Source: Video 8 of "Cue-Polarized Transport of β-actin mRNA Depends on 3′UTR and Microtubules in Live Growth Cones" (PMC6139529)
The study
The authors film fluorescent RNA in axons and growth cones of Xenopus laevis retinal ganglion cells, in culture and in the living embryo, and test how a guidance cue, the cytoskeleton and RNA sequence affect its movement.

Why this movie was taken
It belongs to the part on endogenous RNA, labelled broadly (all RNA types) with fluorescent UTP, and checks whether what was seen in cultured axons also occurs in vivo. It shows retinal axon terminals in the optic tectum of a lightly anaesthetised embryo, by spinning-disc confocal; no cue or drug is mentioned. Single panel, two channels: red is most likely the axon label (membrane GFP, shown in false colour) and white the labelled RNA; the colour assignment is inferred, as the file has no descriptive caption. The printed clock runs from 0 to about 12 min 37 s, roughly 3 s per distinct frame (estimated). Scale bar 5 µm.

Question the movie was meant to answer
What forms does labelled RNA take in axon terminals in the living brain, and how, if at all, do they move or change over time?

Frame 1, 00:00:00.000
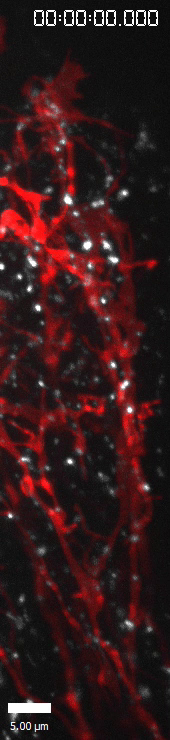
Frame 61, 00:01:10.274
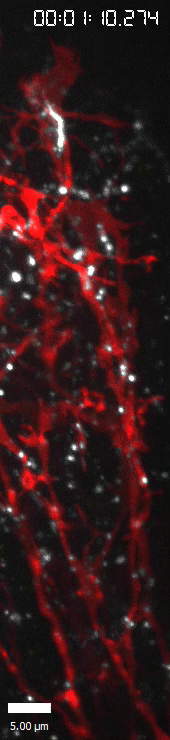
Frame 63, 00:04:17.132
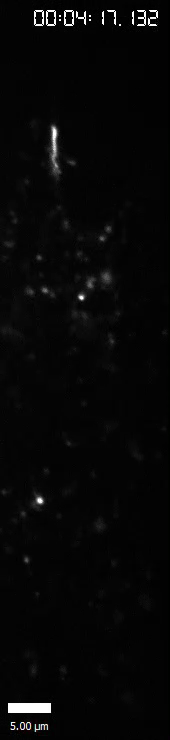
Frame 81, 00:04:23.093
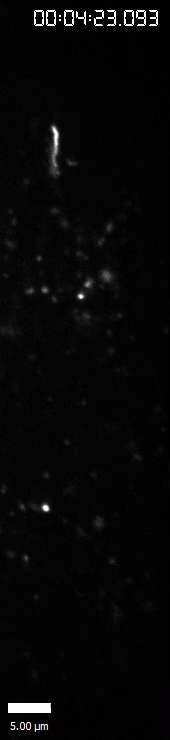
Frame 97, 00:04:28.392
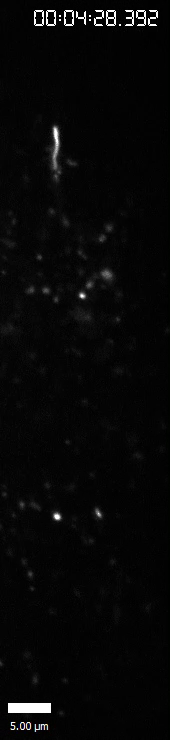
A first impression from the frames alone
A 5 µm RNA-rich rod travels at organelle-like speed, passes a broad terminal and stops at one growth cone. The frames show one cohesive body, 4.5-5 µm long, covering about 60 µm in 39 s (peak about 2.3 µm/s). It passes the broad terminal and the bright junction granule without leaving visible signal, then slows sharply at the neck. Typical RNA granules in these axons average about 0.17 µm/s (cited in the notes), and no other object in the field has this size, length or speed. Inference: the RNA may ride on, or lie inside, a tubular membrane organelle. Candidates are a lysosomal or late endosomal tubule, or a mitochondrion, whose own transcription could take up labelled UTP even though earlier dual imaging argued against general mitochondrial labelling. A train of granules or, less likely, an intracellular contaminant remains possible. The background describes granules, not a long flexible cargo.

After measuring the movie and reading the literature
The fast RNA rod is the paper's "RNA worm"
In the one living-brain movie available, a single 5 µm rod of labelled RNA races along a frog nerve fibre at up to about 2.4 µm per second and stops at its growing tip, but the source paper already names, shows and speed-plots this same rod as an "RNA worm".

What cannot be settled comes first. No organelle marker was imaged with this rod in the living brain, only one such rod was filmed, and no worm has been tested with a lysosomal or late-endosomal marker. What it is made of and what drives it are untested.

What is seen: one elongated RNA-labelled body enters from the axon side of the field in frame 5 and runs to one growth cone. Tracked in 19 images, it covers about 58 µm in 39 s, peaks at 2.4 µm/s, slows gradually from about 18 s and is nearly still by about 60 s. In clean frames its length is about 5 µm both moving and stopped, so it is not a streak drawn by motion; fits elsewhere are spoiled by neighbouring granules, glare or dimness. Its unsaturated profile is continuous. The broad terminal returns to its earlier brightness afterwards; the junction is saturated and ends slightly higher, so only a large deposit is excluded. The observation is confirmed, except that the slowing is gradual.

The interpretation is partly supported. A mitochondrion is unlikely by analogy with culture. In Video_9, MitoTracker signal is raised on rod A in 2 of 18 frames and on rod B in 8 of 19 frames, in both cases while beside or over a mitochondrion, and returns to baseline away from it. The authors report the same. My ER test on the one rod in Video_11 is indecisive: ER signal drops from 141 to 26-48 as it leaves dense ER, but exceeds its surroundings in 7 of 10 frames. The authors saw no obvious overlap. A lysosomal tubule and a tight train of granules or ribosomes both remain open; the LysoTracker figure shows only round granules. The overlay prevents reading membrane GFP on the rod.

Rods are clear in 3 of 5 other movies opened. In the movie captioned β-actin mRNA, 11 of 820 blobs are elongated. The authors state that worms appear only with broad UTP labelling, but the text describes that movie differently, so it is a weak control.

None of this is new. The paper has a section on "RNA worms", 3-10 µm long and 1-3 µm/s. Figure 8A shows this very rod at these times, and Figure 8B plots its speed falling from about 2.6 µm/s to zero, then its later condensation and fission. The abstract already suggests "a novel transport organelle". What remains is the question the authors left open, the worm's composition, and this movie cannot answer it.

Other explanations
Likelihoods are judgements and readings overlap. 1) Mitochondrion, about 3%: 2 of 2 rods in Video_9 return to baseline MitoTracker away from mitochondria; worms are reported faster than mitochondria (1-3 vs 1 µm/s or less); the companion study reports Cy5-UTP and mito-GFP label distinct structures in vivo. Untested in this rod. 2) ER tubule, about 8%: authors report no obvious overlap; my ring test is indecisive. 3) Late endosome/lysosome tubule, about 25%: some round RNA granules carry LysoTracker, RNA associates with endosomes in these axons; the Discussion's "apparently independent of ER and lysosomes" is not a test of worms. 4) Tight train of granules or ribosomes, about 25%: the authors' own suggestion; later condensation and fission fits; continuous profile and steady length disfavour loose granules, resolution cannot exclude tight ones. 5) Contaminant or intracellular bacterium, about 4%: untested; fission into round granules and similar rods in other movies weigh against it. 6) Motion smear or display artefact, 1% or less.

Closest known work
Nearest: PMC6139529 (source, opened): identical rod, length range, speed plot and organelle interpretation; nothing of the observation is left as new. PMC5563073 (opened): Cy5-UTP RNA in tectal axons, punctate, mean anterograde 10 µm/min (0.17 µm/s); passages read do not mention rods. PMC6333918 (opened): Cy3-UTP granules associate with endosomes in the same axons; passages found do not describe elongated RNA structures. PMC6890474 (opened): RNA granules hitchhike on lysosomes via annexin A11; granules, not rods. PMC6882739 (opened): review citing the source for RNP motion; no worm in the passages found. PMC11156585 (abstract only): axonal mRNA on lysosome-related vesicles.

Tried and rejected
Z-stack smear: rejected, similar length at rest. Signal left at terminal or junction: none resolvable, junction saturated. Membrane GFP on the rod: overlay unusable. First count of elongated objects was contaminated by scale bars and clocks and redone with masks. Whole-frame RNA/organelle pixel correlation (0.16-0.37) is positive, but shared axon geometry makes it no colocalisation test. Per-rod organelle test: MitoTracker negative for 2 of 2 rods away from mitochondria; ER ring test indecisive for 1 rod. Brightening not explained.

